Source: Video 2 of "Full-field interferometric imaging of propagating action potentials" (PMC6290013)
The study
The authors use label-free, high-speed quantitative phase microscopy (transmission interferometry) on confluent, spontaneously spiking HEK-293 cells expressing the NaV1.3 sodium and Kir2.1 potassium channels, grown on a transparent multielectrode array, to test whether cell shape changes during action potentials and whether spikes can be detected optically.

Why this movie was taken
It compares two spike-triggered averages (STA) of phase recordings from one field of 53 × 26.5 µm. Top: spike times found optically, by an iterative algorithm using a spike template from other cells. Bottom: spike times from the electrode array. Recording was at 50,000 frames/s, with 50 frames binned into 1 ms steps. Each frame is an average over many spikes, not one event. Colour is phase change in mrad: red positive (thicker), blue negative (thinner), white none. The printed clock runs from -30 to 167 ms relative to the spike trigger. The black disc is masked, probably an electrode (10 µm wide); the paper excludes noisy pixels there. Axes in µm.

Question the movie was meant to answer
How does phase change across the field around a spike, and how do the two averages compare in space and time?

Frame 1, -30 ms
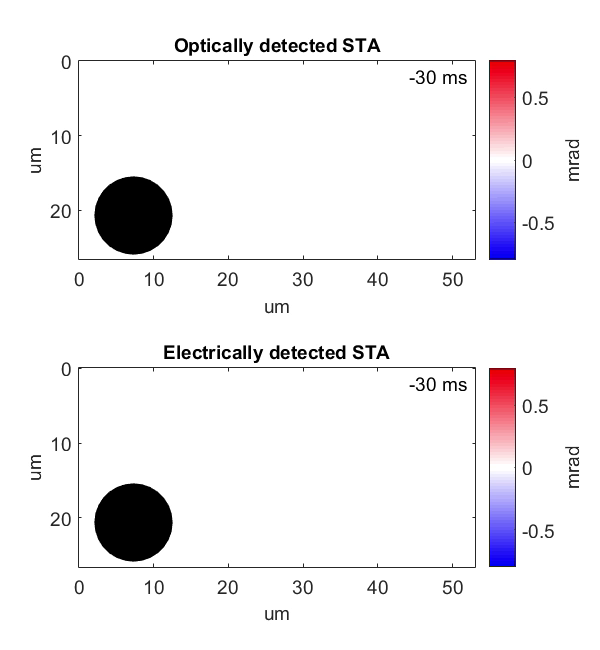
The system is a confluent sheet of HEK-293 cells made excitable by two channels. Kir2.1 holds the membrane near the potassium equilibrium potential. When depolarization reaches threshold, NaV1.3 opens and sodium influx drives the upstroke; NaV1.3 inactivation and Kir2.1 current then restore rest. In other work, confluent HEK cells are coupled by gap junctions, so spikes can spread from cell to cell.

The experiment asks whether this voltage swing also moves the cell. Membrane tension depends on voltage, so depolarization could slightly reshape a cell against its cortex and attachments, thickening some regions and thinning others. Phase reports thickness multiplied by the refractive index difference from the medium, so a change below 1 mrad would probably mean only a few nanometres. Water or ion movement that changes volume or index is an alternative. Averaging many spikes is needed to reveal so small a movement.

At -30 ms the cells are presumably between spikes and polarized, but the frame cannot prove it: both averages are uniformly zero, without even residual noise, so this is probably the reference from which change is measured. Cell borders are invisible because only phase change is mapped. The masked disc, probably the electrode, hides any motion there.

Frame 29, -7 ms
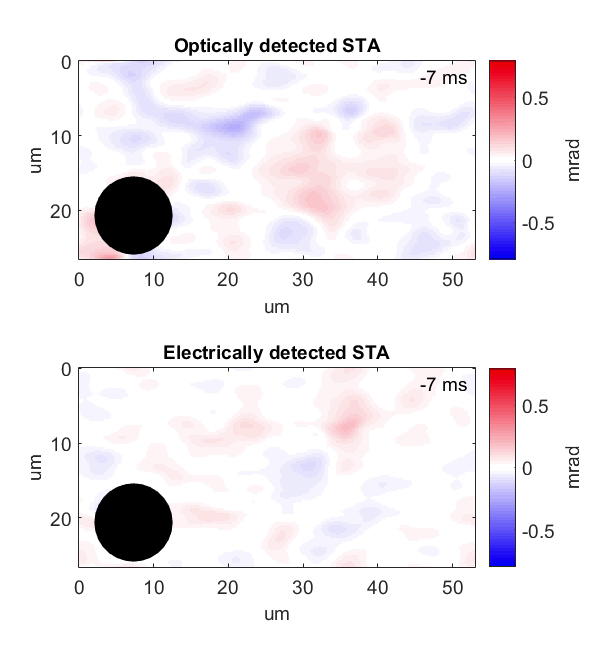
The cells show no fast displacement yet that can be tied to the spike, as expected if the membrane is near rest under Kir2.1 current, with most NaV1.3 channels closed. From -26 to -11 ms the optically timed average carries weak patches that shift and even reverse sign within milliseconds, as residual noise, vibration or cell motion unrelated to the spike would.

The electrically timed average does something slower. A positive patch in the upper middle of the field grows gradually, reaching about 0.1 mrad, while the central area thins by a few hundredths of a mrad. Cells still settling after an earlier spike could do this, because change is counted from the -30 ms reference. If so, the coming spike should push the same places the opposite way; simple noise need not.

At -7 ms the optical average gains a broader, roughly cell-sized thickening in the central field, beside a thinning band. This could be early depolarization reshaping a cell, but the electrical average is weakly negative there. Differences in trigger timing, or an optical template selecting matching fluctuations, could explain the mismatch. If it is a real response, it should grow in place and appear in both averages.

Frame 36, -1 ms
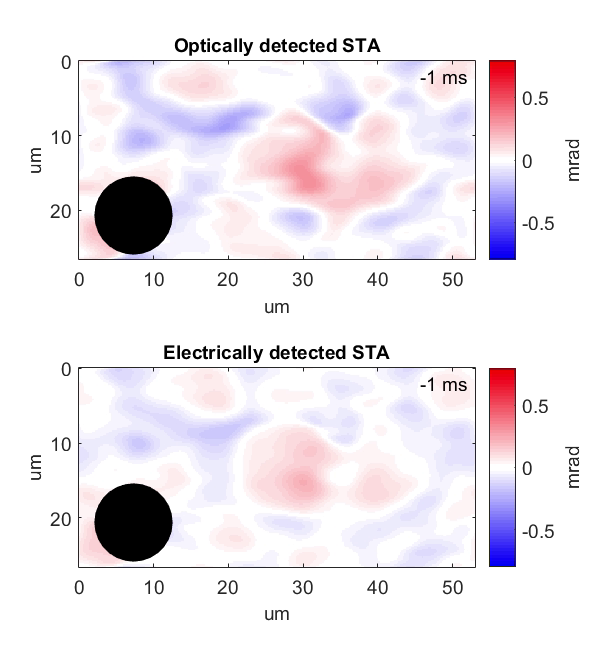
The cells are now deforming with the spike, probably as NaV1.3 current depolarizes them. The central thickening passes the test set earlier: it grows in place in the optically timed average and emerges in the electrically timed one from about -3 ms, reaching roughly 0.25 to 0.35 mrad by -1 ms. Both averages also share the thinning band toward the electrode and weaker thinning around the centre. Such paired gain and loss suggests that rising membrane tension is rounding cells up, lifting their centres while their margins flatten; uniform swelling would not easily thin the margins.

The electrical average turns upward at about -5 ms and gains steeply in the last 2 ms, fitting a fast upstroke. The optical average starts several milliseconds earlier and climbs more gradually, so its trigger times are probably scattered or fall later in the spike; some template-selected noise may contribute. No travelling front is resolved. In the companion recording of this study the deformation crosses a sheet at roughly 30 µm per ms, so it would cross this field in under 2 ms and is hard to see here.

The early upper-middle patch in the electrical average has reversed: the area that had thickened slowly is now thinning as the centre thickens. That fits cells finishing their relaxation from an earlier spike and then deforming again.

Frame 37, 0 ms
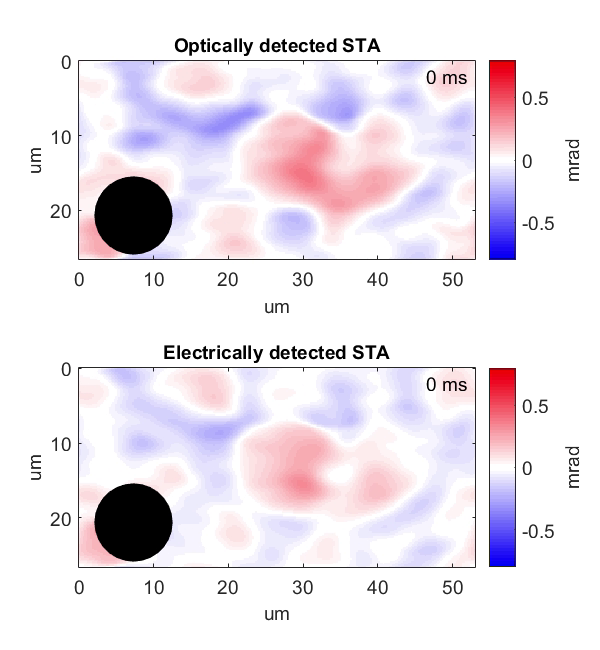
The cells keep deforming through the trigger time, probably because NaV1.3 current is still driving the upstroke. The thickening strengthens in place in both averages within 1 ms, to roughly 0.4 mrad in the optically timed one and slightly less in the electrically timed one. The thinning band toward the electrode deepens along with it, which further supports redistribution of cell height rather than swelling alone.

The two averages now resemble each other more closely: both show a larger thickened lobe beside a smaller one, with a weaker zone between them. The lobes could be neighbouring cells depolarizing almost together, as gap-junction coupling would allow, or two parts of one cell; without visible borders this stays open. Neither lobe visibly leads at 1 ms steps.

An extracellular electrode typically responds most strongly while voltage is changing fastest, so the trigger need not mark peak depolarization. If shape follows voltage, the deformation should keep growing.

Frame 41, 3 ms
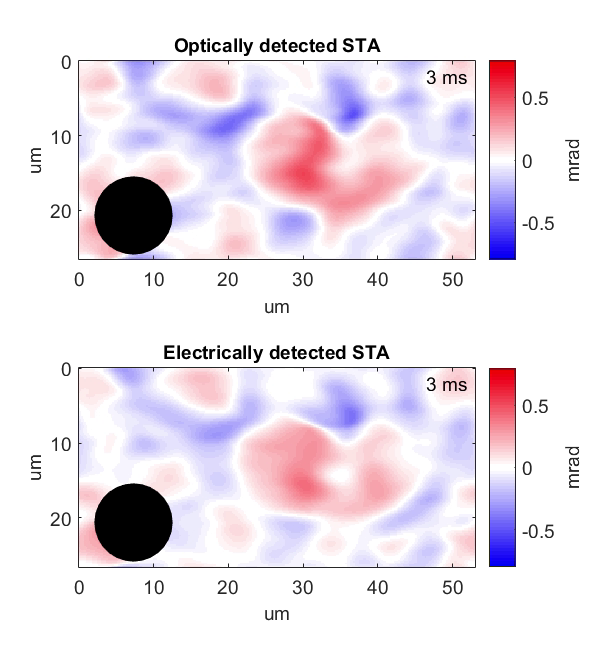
The cells keep deforming after the trigger, as expected if their shape follows voltage while the membrane is still depolarized. In these cells the depolarization may outlast the fast sodium influx: Kir2.1 passes little outward current at positive-going voltages, so as NaV1.3 inactivates, repolarization can start slowly. Viscous drag from the cortex and cytoplasm could also delay the shape change.

By 3 ms the thickening reaches about 0.55 mrad in the optically timed average and 0.4 mrad in the electrically timed one. The optical rise dips briefly at 1 ms, so differences near 0.1 mrad between single steps are probably noise.

The clearest new feature is a small thinning zone in the notch between the lobes, which deepens in both averages beside steep thickening. That favours local redistribution, perhaps at a cell margin. The lobes now join more fully around a weak centre in the electrical average, so one cell with an uneven response remains as plausible as two coupled cells.

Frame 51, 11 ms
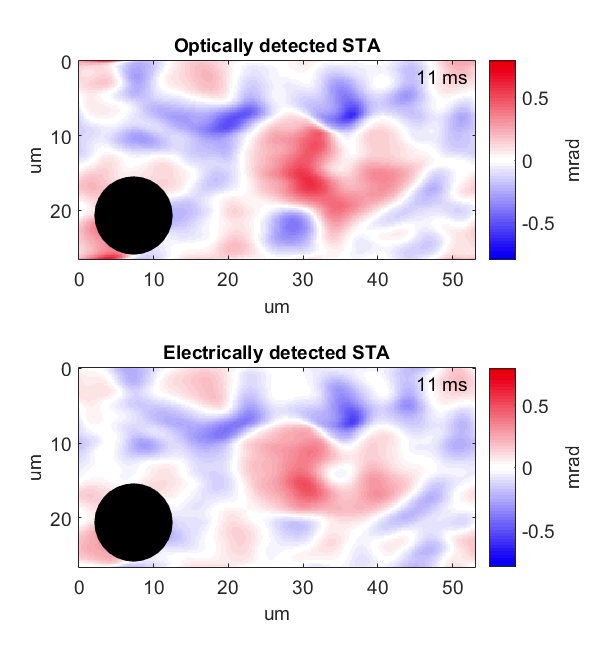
The cells hold and slowly deepen their deformation instead of relaxing, which suggests the membrane is still depolarized 11 ms after the trigger. Most of the shape change was in place by 3 ms. Over the next 8 ms the peak thickening gains only 0.05 to 0.1 mrad, to roughly 0.6 mrad in the optically timed average and 0.5 mrad in the electrically timed one. A fast upstroke followed by a plateau, with little outward Kir2.1 current, would fit these two phases. Viscoelastic creep of the cortex under steady tension could give the same slow phase.

Slow water entry is a weaker explanation on its own, because the thinning in the notch also deepens in both averages, to about -0.6 mrad. The thickened outline barely spreads, so no wave is visible crossing the field.

The thinning patch beneath the larger lobe strengthens mainly in the optical average, so its size may partly reflect template selection or noise.

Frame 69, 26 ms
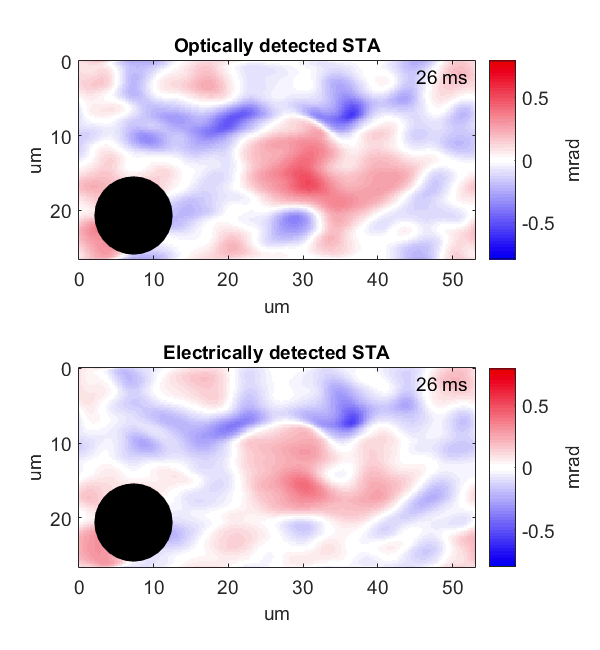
The cells remain deformed but are beginning to relax, which suggests that the membrane is slowly leaving its plateau. Between 11 and 26 ms the peak thickening eases from about 0.6 to 0.5 mrad in the optically timed average and from about 0.5 to 0.4 mrad in the electrically timed one. The loss is gradual and much slower than the rise. A small net outward current, as Kir2.1 only gradually escapes its block at depolarized voltages, could produce this. Spikes of different durations would also smear a sharper repolarization into a slow average decline.

Steady creep of the cortex should have kept the deformation growing, so it is now a weaker explanation for the whole slow phase. Stress relaxation or noise drift could still contribute, because the notch between the lobes stays near -0.6 mrad and does not clearly recover with the thickening. The outlines stay in place in both averages, so the deformation fades where it arose rather than travelling onward.

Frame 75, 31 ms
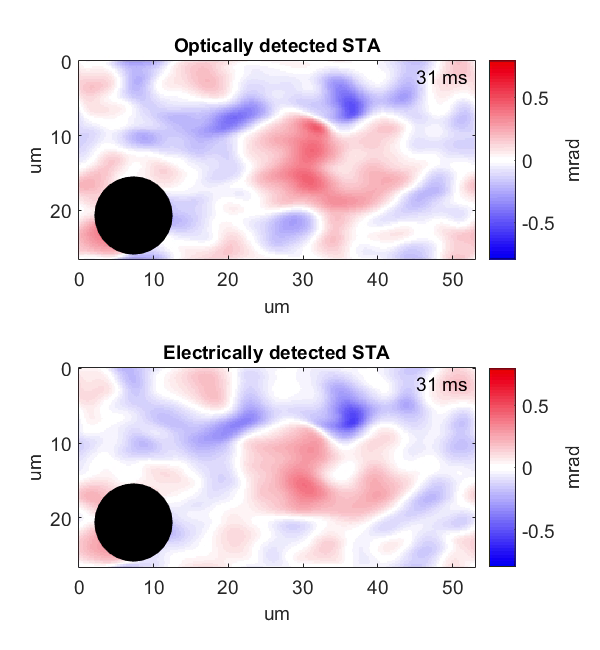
The cells stay deformed, with little further net relaxation from 26 to 31 ms, so repolarization is probably still slow and incomplete. The main thickening remains near 0.5 mrad in the optically timed average and 0.4 mrad in the electrically timed one.

Relaxation is uneven. The thinning band toward the electrode and the patch beneath the larger lobe weaken slightly in the optical average but hold in the electrical one, and the notch stays between -0.5 and -0.6 mrad. Beside it, the larger lobe's thickening extends to its margin, gaining roughly 0.2 mrad over several steps in the optical average but far less in the electrical one.

A HEK cell is small enough to be nearly isopotential, so voltage alone would not make parts of one cell relax differently. Local cortical stiffness or attachment could, as could neighbouring cells repolarizing at different times. The same margin stood high soon after the trigger, sank by about 20 ms and now rises again while the rest of the cell does not, so a small motion of a steep cell margin, separate from voltage, is more likely.

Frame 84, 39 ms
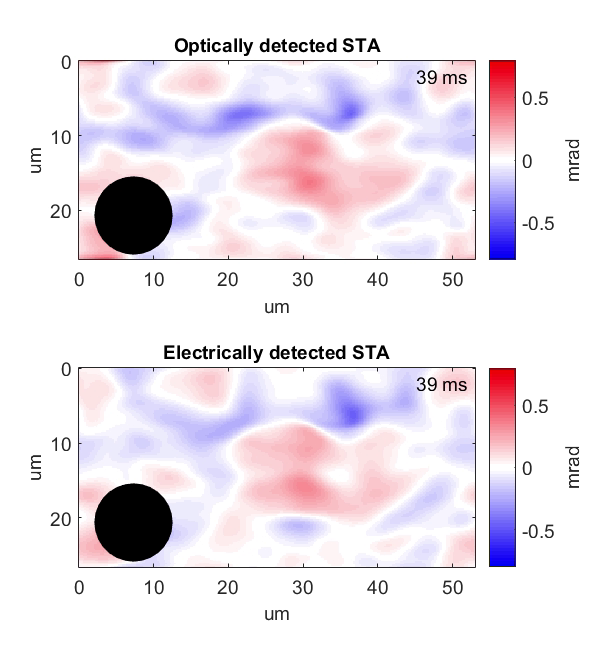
The cells resume a slow relaxation, consistent with the membrane drifting back toward rest as Kir2.1 regains outward current. Thickening changes little until about 35 ms, then eases by 39 ms to roughly 0.4 mrad in the optically timed average and slightly less in the electrically timed one, where the loss is smaller.

The notch now begins to recover too, losing about a fifth of its depth in both averages, mostly after 36 ms, and the band toward the electrode pales in both. Their delayed but parallel decline suggests that they share a driver with the thickening, and makes separate local stress relaxation less necessary.

The marginal thickening beside the notch fades optically, but it also rises electrically, peaking near 35 ms, about 3 ms after the optical peak. In both averages it follows an earlier rise by roughly 28 ms. A small rhythmic motion of the sample, present in both averages and unrelated to voltage, would explain this better than unshared noise. Only the patch beneath the larger lobe disagrees, fading optically while strengthening slightly electrically. No sharp return to rest is visible, so slow repolarization and varying spike durations both remain possible.

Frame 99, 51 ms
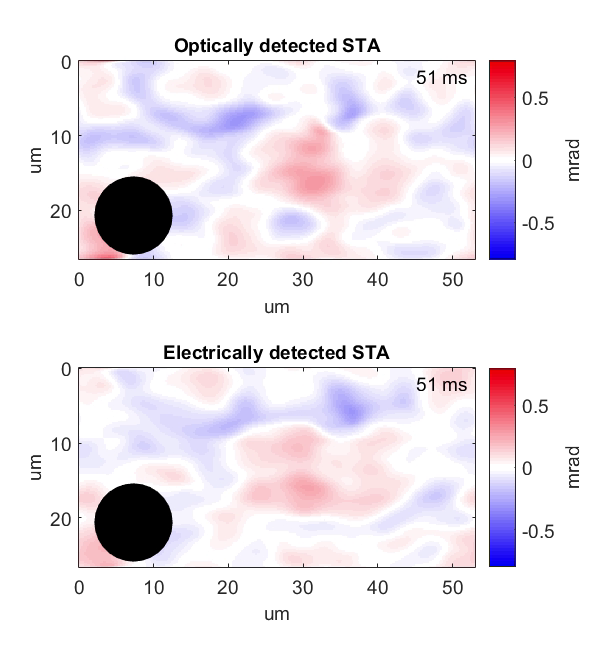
The cells continue to relax, with thickened and thinned regions now declining together, as expected if one falling drive, probably membrane voltage, holds both. By 51 ms the main thickening is down to roughly 0.3 mrad in the optically timed average and 0.25 mrad in the electrically timed one, about half the 11 ms peak. The notch weakens to about -0.3 mrad in both, mostly after 43 ms, and the smaller lobe fades too.

Once Kir2.1 escapes its block, its rising outward current should speed the return of a single cell to rest. No such step appears here. Averaging spikes of different durations could hide it, or the cortex could recoil more slowly than voltage falls; these averages cannot separate the two.

Beneath the larger lobe, thinning strengthens in the optical average and fades in the electrical one, the reverse of the previous interval. These swings are probably noise riding on a weak spike-linked thinning, since the patch first deepened with the upstroke in both averages. The remaining deformation stays in place, so recovery is incomplete.

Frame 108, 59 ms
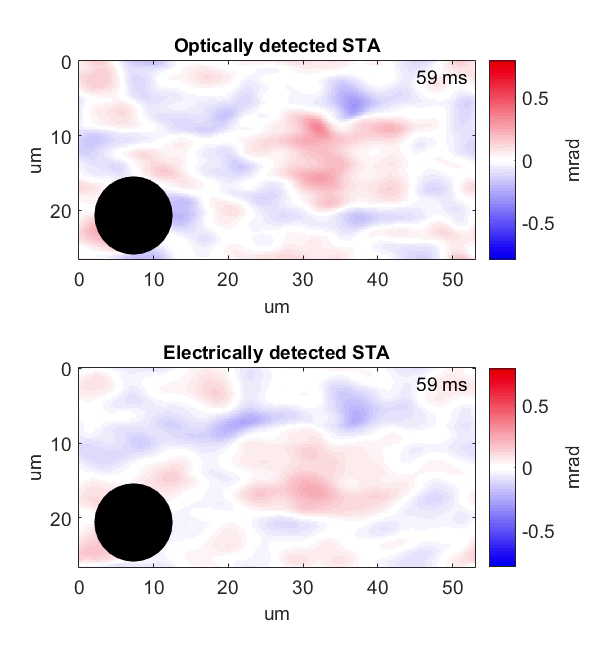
The cells keep relaxing, which suggests that the drive holding their shape, probably voltage, is still falling slowly. From 51 to 59 ms both lobes lose roughly a quarter of their remaining mean thickening in both averages, continuing the earlier decline, although the strongest point changes little and stays near 0.25 mrad.

One small place runs against this. The margin beside the notch thickens optically to roughly 0.35 mrad while the notch itself deepens back to about -0.3 mrad; electrically the notch keeps recovering. A renewed depolarization should reload both lobes, which instead continue to thin, so it is unlikely. This is about 28 ms after the same margin last rose, so the rhythmic motion suspected earlier is the better reading: a steep margin shifting sideways by a tiny amount would thicken one side and thin the other.

The band toward the electrode and the patch beneath the larger lobe fade mainly in the optical average, so their fine timing is uncertain. Longer-lasting spikes in the average, or a cortex recoiling more slowly than voltage, could sustain the remaining tail.

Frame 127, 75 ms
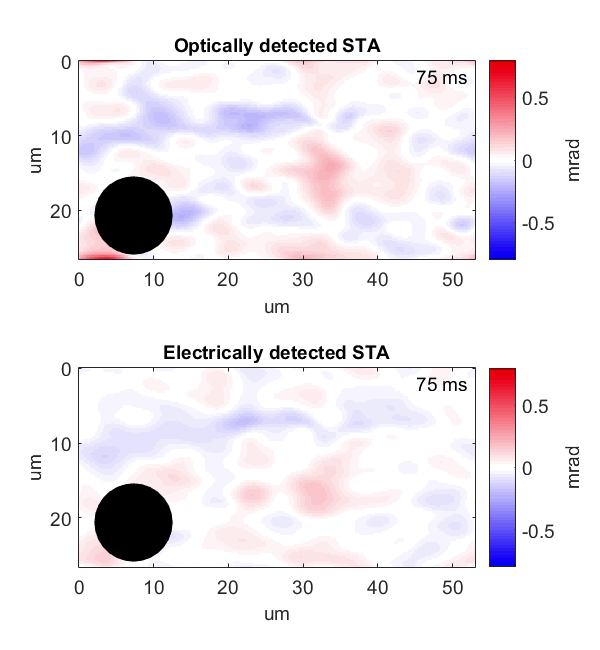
The cells come much closer to their pre-spike shape, probably as the membrane nears rest. From 59 to 75 ms the larger lobe loses more than half of its remaining mean thickening in both averages. Its strongest point is left at about 0.25 mrad in the optically timed average and under 0.2 mrad in the electrically timed one, the smaller lobe is faint and the notch has almost gone.

This broad recovery is smooth, but the margin is not. Thickening beside the notch and thinning within it strengthen briefly, peaking near 61 ms optically and 64 to 65 ms electrically, then collapse within a few milliseconds. Each peak follows the previous one by about 29 ms, so it continues the rhythmic motion and need not report any channel current. The optical rhythm leads the electrical one by 3 to 4 ms, as the optical onset did, which fits optical triggers falling a few milliseconds later in the spike.

The band toward the electrode pales electrically with the recovery, while optically it first fades and then deepens again slightly; the optical change is probably noise or motion.

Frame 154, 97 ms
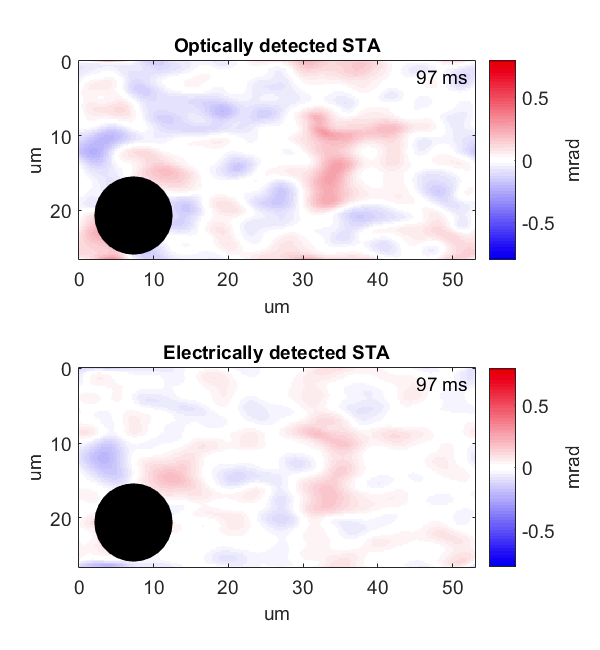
The cells are probably back near rest, with Kir2.1 holding the membrane negative while NaV1.3 recovers from inactivation, because little of the spike's own pattern remains. The broad response keeps fading until about 90 ms: in the electrically timed average both lobes and the notch return close to zero, and in the optically timed one only a weak trace of the lobes is left. The band toward the electrode recovers as well, fully electrically and partly optically, so it does follow the spike.

What persists is a narrow column, steady at 0.25 to 0.3 mrad optically and 0.15 to 0.2 mrad electrically. If voltage held it, it should look like a fainter copy of the earlier pattern, which it does not. Incomplete cortical recoil or slow cell motion is more likely.

Slow motion is visible elsewhere. A thin patch beside the electrode has deepened steadily since the trigger, to about -0.15 to -0.2 mrad, and a neighbouring thick patch has grown with it, in both averages and without relaxing after the spike. The cells or their contents are probably creeping slowly relative to the starting reference, which may also feed the column.

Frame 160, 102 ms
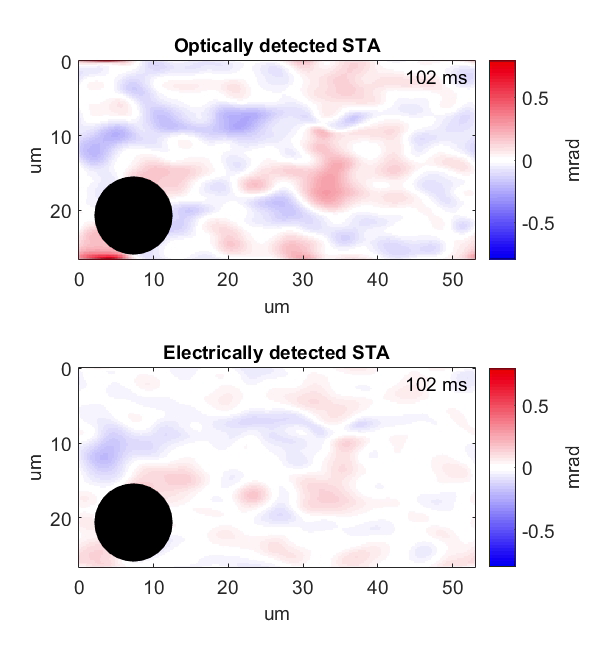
The cells show no further net recovery over these 5 ms, as expected if the membrane is already near rest under Kir2.1 current and little voltage change is left to drive their shape. The residual column stays near 0.3 mrad in the optically timed average and 0.15 mrad in the electrically timed one. Optically its thickening shifts toward one end, while the other end is cut by a narrow thinning line.

That line matches one seen near 75 ms in the same place, about 28 ms earlier, so it is probably the opposite phase of the rhythmic motion that thickens this margin. A small thick spot between the column and the electrode reappears in both averages; the electrical average also carried it for much of the earlier recovery. Both are much smaller than a cell, whereas a new depolarization should rebuild the broad lobes and notch together.

The band toward the electrode deepens optically to about -0.25 mrad, and the larger lobe gains slightly there, while the electrical average shows only a faint change in the band. That is too little to separate a new response from drift.

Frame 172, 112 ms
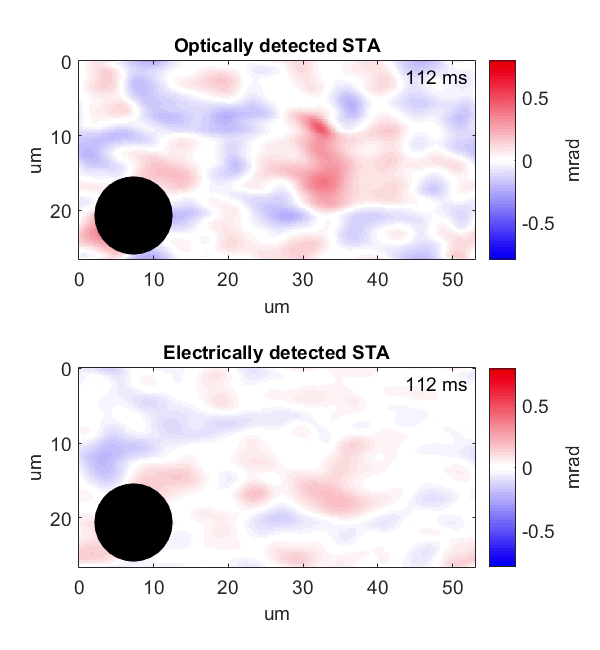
The cells begin to thicken again over the broad central area, possibly because some of them are firing a second time in the sweeps averaged here. From 102 to 112 ms the larger lobe's mean more than doubles in the optically timed average, to about 0.12 mrad, and rises from near zero to about 0.05 mrad in the electrically timed one. The smaller lobe gains a little in both, and the notch starts to thin again optically. Slow drift would not be expected to restore several parts of the spike pattern within 10 ms, although the electrical change is still close to noise.

A sharp spot at one end of the column reaches about 0.5 mrad optically beside the notch. It stands on the margin that has risen rhythmically before and is absent electrically, so it is probably motion at a steep cell margin and is poor evidence for a spike.

NaV1.3 should have had time to recover from inactivation at a resting potential held by Kir2.1, so renewed firing is plausible. If it is real, the lobes, notch and band should grow together in both averages, with the electrical one slightly behind as before.

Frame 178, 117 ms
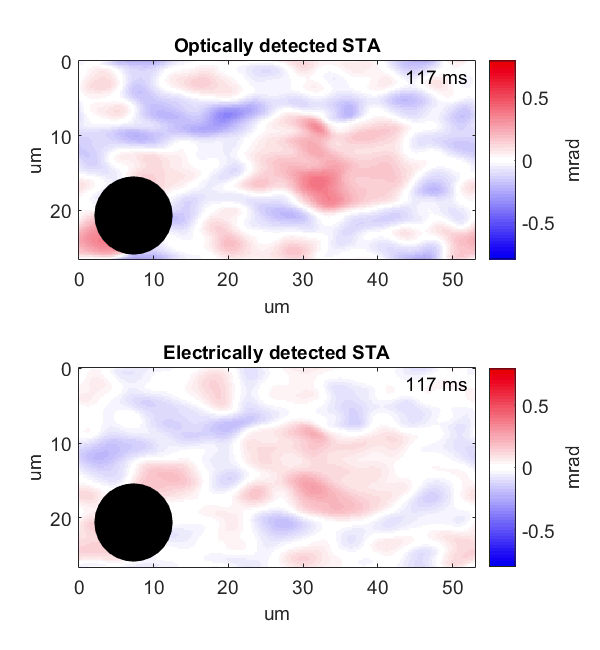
The cells are thickening again over the broad central area, probably because some of them fire a second spike at this delay. From 112 to 117 ms the thickening expands beyond the residual column to refill much of the original outline in both averages, reaching about 0.4 mrad optically and nearly 0.3 mrad electrically. The mean thickening of the larger lobe roughly doubles electrically, and the band toward the electrode deepens in both averages, so the pattern is returning as a whole, as the last note required.

The sharp spot emerges electrically at 116 to 117 ms, about 4 ms after its optical peak. Its rhythm makes it weak evidence, but the lag again fits optical triggers that fall a few milliseconds late in the spike.

Variable intervals between spikes would smear a second response, making it weaker and slower to rise than the first. A whole-cell outline with thinning around parts of its margin argues against simple sideways drift, but a slow disturbance in shared spikes remains possible.

